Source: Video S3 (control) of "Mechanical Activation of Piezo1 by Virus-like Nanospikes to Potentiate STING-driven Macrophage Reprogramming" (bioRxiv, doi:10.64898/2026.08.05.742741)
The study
The authors make mesoporous silica nanoparticles with short (about 5 nm) or long (about 30 nm) rigid surface spikes, and test whether they affect calcium signalling, the mechanosensitive channel Piezo1 and immune activation in macrophage-like cells.

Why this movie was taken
It is the no-nanoparticle control for two companion movies with short- or long-spiked particles. The text links Video S3 to SV40-immortalised human microglial cells; the file itself does not name the cells. They were loaded with Fluo-4, a calcium dye (brighter when cytosolic calcium rises), and kept in a basic salt solution containing calcium. Single greyscale widefield fluorescence panel, 10x objective. The methods give one frame per second for 30 min, with the first 5 min used as baseline and the ionophore ionomycin added at 1700 s as positive control. The file has 1800 frames but only about 450 distinct ones, so its exact timing is unsure. No clock or scale bar is visible.

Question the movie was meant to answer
How does the Fluo-4 signal of individual cells behave over the recording without nanoparticles?

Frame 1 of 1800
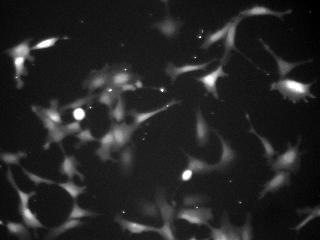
These cells, probably the SV40-immortalised human microglia named in the text, hold cytosolic calcium near 100 nM, roughly ten-thousand-fold below the calcium in the surrounding salt solution. Pumps in the plasma membrane and endoplasmic reticulum (ER) maintain that gradient. In microglia generally, calcium rises when ATP or other ligands trigger IP3-driven release from the ER, when store-operated channels refill it, or when channels such as P2X receptors or Piezo1 admit it from outside. Fluo-4 reports the sum of these fluxes. With no particles present, the recording probes how much individual cells signal spontaneously, and how far the baseline drifts, before ionomycin bypasses the channels and shows whether the dye can still respond.

At the start, most cells are attached and spread, spindle-shaped or branched, with processes that reach neighbours and link them into loose networks. Their moderate, uneven Fluo-4 signal fits resting calcium, but a single frame cannot separate calcium from dye loading or cell thickness, so the brighter somata than processes need not mean higher calcium there. Two compact, rounded bodies are near saturation; they are probably detached or dying cells that have lost calcium control, though thickness or heavy loading could also explain them. Whether any cell is actively signalling needs later frames.

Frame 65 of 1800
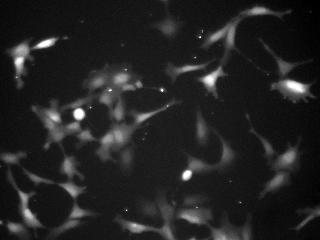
Nearly every cell loses a little Fluo-4 signal over this first stretch, about a minute at the stated frame rate. Above background the typical cell dims by about 8%, somata and processes together, while the cell-free space stays the same. A shared, smooth fall across cells that do not all touch is not calcium signalling passed between them. Early photobleaching or dye export is probable, and a common settling of calcium after handling is also possible; one wavelength cannot separate these.

No cell shows a clear rise and fall on top of this decline, and no wave passes along the contacts in the clusters. In other microglial preparations, IP3-driven transients often last tens of seconds, so an event of that length should be visible here, though briefer or very local ones could be missed.

The two rounded bodies stay near saturation, so they retain dye and have probably not lysed, but saturation would hide further calcium changes in them. Processes keep their positions, with no obvious retraction or migration.

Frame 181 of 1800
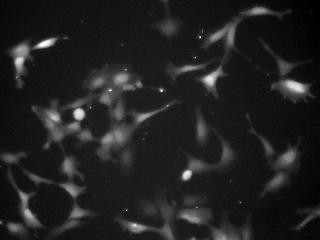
The shared dimming continues in most attached cells, by a further 8% or so, and it touches faint cells as well as bright ones. Photobleaching or dye export probably contributes. The fall is not uniform, however: the ruffled cell at the right begins to dim much faster than its touching neighbour, while the faint spindle cell near the centre has already turned and starts to brighten. Those differences suggest that each cell's own calcium balance or dye handling adds to the common trend. No soma shows a discrete rise and fall, and no signal passes between touching cells.

Both rounded bodies fade steadily from near saturation, and by similar amounts, without a change of outline. They are probably bleaching or leaking dye, or briefly recovering some calcium control; their similar course argues against a membrane fault peculiar to one of them. Sudden lysis would have emptied either one faster.

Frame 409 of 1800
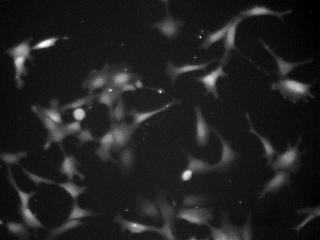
The cells now diverge. The faint spindle cell near the centre, the slender cell to its right and the isolated cell at the top each brighten by roughly 40 to 50% above background over minutes, while the ruffled cell at the right loses about a fifth of its signal. The light summed over each whole cell changes as much as the soma does. A focus shift or rounding, which mainly redistributes light, therefore explains little of it. A slow rise of resting calcium, with entry slightly exceeding extrusion, is probable in the brightening cells; calcium decline, dye export or bleaching could each explain the ruffled one.

None of these is a spike, and none spreads to neighbours. If the stated timing applies, this stretch crosses the end of the five-minute baseline, and no step follows, so the cells are not responding together to any disturbance at that point.

The left rounded body keeps fading, while the other reaches its lowest level near frame 340 and starts to recover. The two small compact bodies at the top of the central cluster have also begun to brighten. All still retain dye. Processes and contacts persist.

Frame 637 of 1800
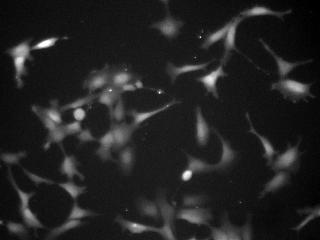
Most attached cells now gain signal, typically about 8%, reversing part of their early loss. Bleached dye cannot return, so slowly rising calcium is a likely contributor. One cell departs much further. The faint cell at the lower edge of the central cluster brightens by about 60% above background, mostly after frame 500, and levels off at the end. Light collected from the whole cell rises with it, so rounding or refocusing is not enough; a slow calcium rise, with influx exceeding extrusion, is the better reading. It is too slow for a typical IP3-driven spike, and the cells it touches do not follow.

No wave crosses the clusters, and cells keep their processes and contacts. The rounded body in the left-hand cluster fades slightly more and bottoms out near the end. The other rounded body climbs again, and the two small compact bodies at the top of the central cluster brighten steadily, so these bodies are not moving in step.

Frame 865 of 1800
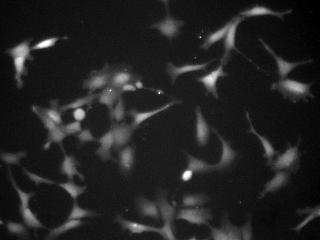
The cell at the lower edge of the central cluster fires the clearest transient so far. Its signal sags slightly until about frame 706, then climbs about 70% above background to a peak near frame 800 and is already falling by 865. Under the stated timing the peak lasts about a minute and a half at half height. Release from the ER followed by store-operated entry, or a pulse of entry alone, could produce this. The light from the whole cell rises with the soma, so a change of thickness or focus is a weaker explanation, though the soma does become lumpier and gains a small bright patch at its lower end, perhaps a fold or bleb.

The touching somata do not brighten with it, and one dims slightly, so no wave spreads through the contacts. In the lower cluster two blurred cells also step up, one of them within less than a minute, and hold the new level, which suggests separate slow calcium rises.

The rounded body in the left-hand cluster has turned and begins to regain signal, and the other is close to saturation again; both retain working dye.

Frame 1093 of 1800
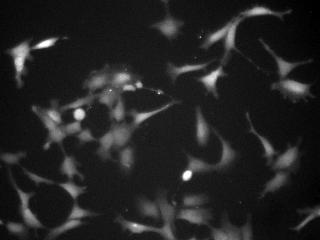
The cell at the lower edge of the central cluster ends its transient. Its signal falls to a plateau by about frame 930, as extrusion and ER uptake overtake entry and release, and then holds with only a minor hump. The plateau stays above the level it had before brightening began, so clearance stops at a raised set point and does not return the cell to its original rest. The small bright patch persists and its neighbours stay steady.

Towards the end, a narrow soma in the middle of the central cluster starts a separate slow rise, again without its neighbours. The other attached cells show no distinct transient or spreading wave and no widespread remodelling of their processes.

The rounded body in the left-hand cluster continues to brighten, the other returns to saturation, and the two small compact bodies at the top of the central cluster keep climbing. Signal lost only to bleaching or leakage could not come back, so calcium is probably rising in these bodies as their extrusion weakens.

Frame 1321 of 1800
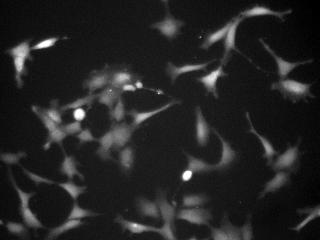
The rounded body in the left-hand cluster completes most of its recovery: its Fluo-4 signal climbs fastest before frame 1230 and ends near saturation. Its calcium is probably rising because entry or release from stores now exceeds weakened extrusion, as might happen in a stressed or dying cell. A small vertical movement could contribute, but its outline stays almost unchanged and its neighbours do not brighten with it. The two small compact bodies at the top of the central cluster brighten by a similar slow climb, so this behaviour belongs to several compact bodies and not to one.

The narrow soma in the middle of the central cluster peaks near frame 1130 and relaxes over about two minutes under the stated timing, a second private transient in an attached cell. The cell at the lower edge of the cluster stays on its plateau, and its small bright patch fades. No wave spreads, and the remaining attached cells drift up only slightly.

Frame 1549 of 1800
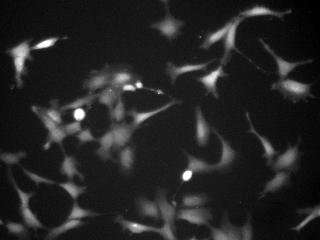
The rounded body in the left-hand cluster completes its rise and then holds it, at or near saturation with the same outline. This weakens a brief release from stores as the explanation, since a spike should have begun to decay. Sustained calcium entry against failing extrusion is more likely, as in a stressed or dying cell, although saturation would hide small falls or further rises. Its membrane still retains dye, so it has not lysed. The two small compact bodies at the top of the central cluster show the largest change still readable: they keep climbing and approach saturation.

The attached cells beside these bodies show no accompanying rise. Elsewhere attached cells drift up by only about 3%, without a clear transient or wave, and the cell at the lower edge of the central cluster holds its plateau. Processes and contacts persist. No cell-wide jump suggests that ionomycin has acted yet, as expected if the 1700 s timing applies; the dye's remaining responsiveness in the attached cells is therefore still untested.

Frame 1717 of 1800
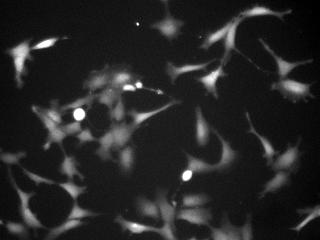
Ionomycin reaches the cells at the end of this interval. Until about frame 1700 the attached cells only drift up by a further 2%. A compact bright particle then appears abruptly in the cell-free space near the isolated top cell at frame 1702, probably carried in by the addition. From about frame 1705 cells across the field begin to brighten together, and by 1717 about nine-tenths of the cell area has risen, typically by 5 to 6% and by more in cells of the lower cluster. The cell-free background hardly changes. A simultaneous rise in cells that do not touch, including ones that never signalled before, fits an ionophore carrying calcium across membranes without channels, and its start matches the stated 1700 s.

The rounded body in the left-hand cluster stays saturated and its bright disc widens gradually, mostly before the addition. It may be swelling as ion control fails, though more of its edge reaching saturation would look similar. The two small compact bodies at the top of the central cluster reach near saturation as well.

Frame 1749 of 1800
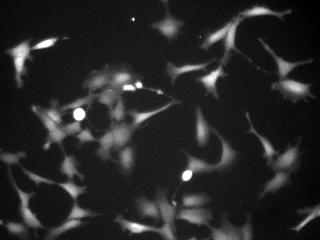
The ionomycin response builds across the whole field. Almost every attached cell gains further signal, typically about 8% in this half-minute, and the typical cell passes half of the rise it will have shown by the end near frame 1729, about half a minute after the stated addition. Calcium is entering down its gradient, and perhaps leaving the ER, faster than the pumps can clear it. Cells in the lower part of the field respond more strongly, and the brightest cell of the lower cluster has nearly levelled off while the isolated top cell is still climbing; uneven mixing, different pump capacity or different dye load could each explain that.

The ruffled cell brightens too, so the dye left in it still reports calcium. No process visibly retracts. The particle near the isolated top cell drifts slowly away from it, as a free particle in gentle fluid movement would. The rounded body in the left-hand cluster stays saturated, so any ionophore effect on it is hidden.

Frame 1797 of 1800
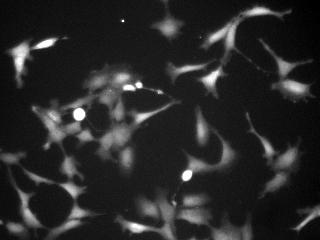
The attached cells end the recording with calcium still raised by ionomycin and still creeping upward. The typical cell stands about 21% above its level just before the addition, with a range of roughly 10 to 44%, and the climb is slowing without any decay. Pumps therefore have not restored the gradient, as expected while the ionophore keeps the membrane leaky. The rise is modest and shows no plateau in many cells, so a low effective dose or incomplete mixing is likely, and it should not be read as maximal dye response. No process visibly retracts, and the loose particle keeps drifting. The rounded bodies remain saturated and dye-filled.

This response shows that the dye in the attached cells could report a calcium rise. The earlier scarcity of transients is therefore probably real quiet: without particles, most cells drift slowly, and only two somata showed a clear private transient, beside a few slow sustained rises and several probably stressed or dying compact bodies. Spikes lasting only a few seconds could still have been missed, and each trace remains relative because the starting dye load is unknown.

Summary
These probable microglia hold cytosolic calcium far below that of the surrounding solution, with pumps balancing leak through channels and stores; Fluo-4 reports the net result. From frame 1 to 181 nearly all cells dim, by about 16% above background in the typical cell. Later they diverge: several faint cells brighten slowly, while the ruffled cell at the right settles about 40% below its starting level. Processes and contacts persist.

One central-cluster cell brightens by 637, peaks in a private transient near 800 (13 min) and falls to a raised plateau by about 930. A second soma there peaks near 1130 (19 min). The left rounded body fades until about 630, recovers, and is near saturation from 1321 onward; the second rounded body does the same earlier, with its low near 340. Two small compact bodies at the top of the central cluster brighten from about 200 and approach saturation by 1549. These are probably stressed or dying cells or fragments accumulating calcium.

From about frame 1705 nearly every cell brightens together, reaching about 21% above its prior level by 1797. This is the ionomycin response.

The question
Without nanoparticles, most attached cells show a slowly drifting Fluo-4 signal: a shared early dip, then gradual recovery or divergence over minutes (frames 1, 181, 409, 637). Only two somata show a clear transient (near 800 and 1130), each about one and a half to two minutes wide, and no wave spreads. In other work, Fluo-4-filled microglia in rat brain slices also signalled rarely in their somata, about 0.04 transients per minute (PMC10791787). The field-wide rise from 1705 starts where the methods place ionomycin, which supports one frame per second and shows that the dye could respond. The movie therefore answers the question largely: the control is quiet but not flat. Limits remain. Very brief spikes could be missed, bleaching and dye export mix with calcium at one wavelength, and the modest, still-climbing ionomycin rise is not a maximum for calibration. The early dip also appears in both companion recordings, so slow drift should not be read as a particle effect.

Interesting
First, several compact bodies brighten for many minutes, starting at different times, while attached neighbours do not follow. Failing calcium extrusion in dying cells is plausible; confidence is high for a real signal change, low for cause. Imaging with a ratiometric calcium dye, annexin V and a membrane-impermeant death dye, with and without external calcium, would test it.

Second, the ruffled cell dims strongly by 409 and stays low while its touching neighbour brightens, yet it responds to ionomycin like other cells. Uniform bleaching does not explain this; its calcium may have settled from a raised level, or it may have exported dye. Confidence is high for the difference, low for the mechanism. A ratiometric dye or a calcium-insensitive reference dye, plus an exporter inhibitor such as probenecid, could separate these.

Third, a thin thread runs from the small compact bodies to a bright bead from frame 1, and its faint continuation toward a neighbouring cell's tip becomes visible by about 1093. It may be a retraction fibre, a phagocytic contact or a membrane nanotube; confidence is low. High-magnification membrane and actin imaging, with tracked cargo, would distinguish them.

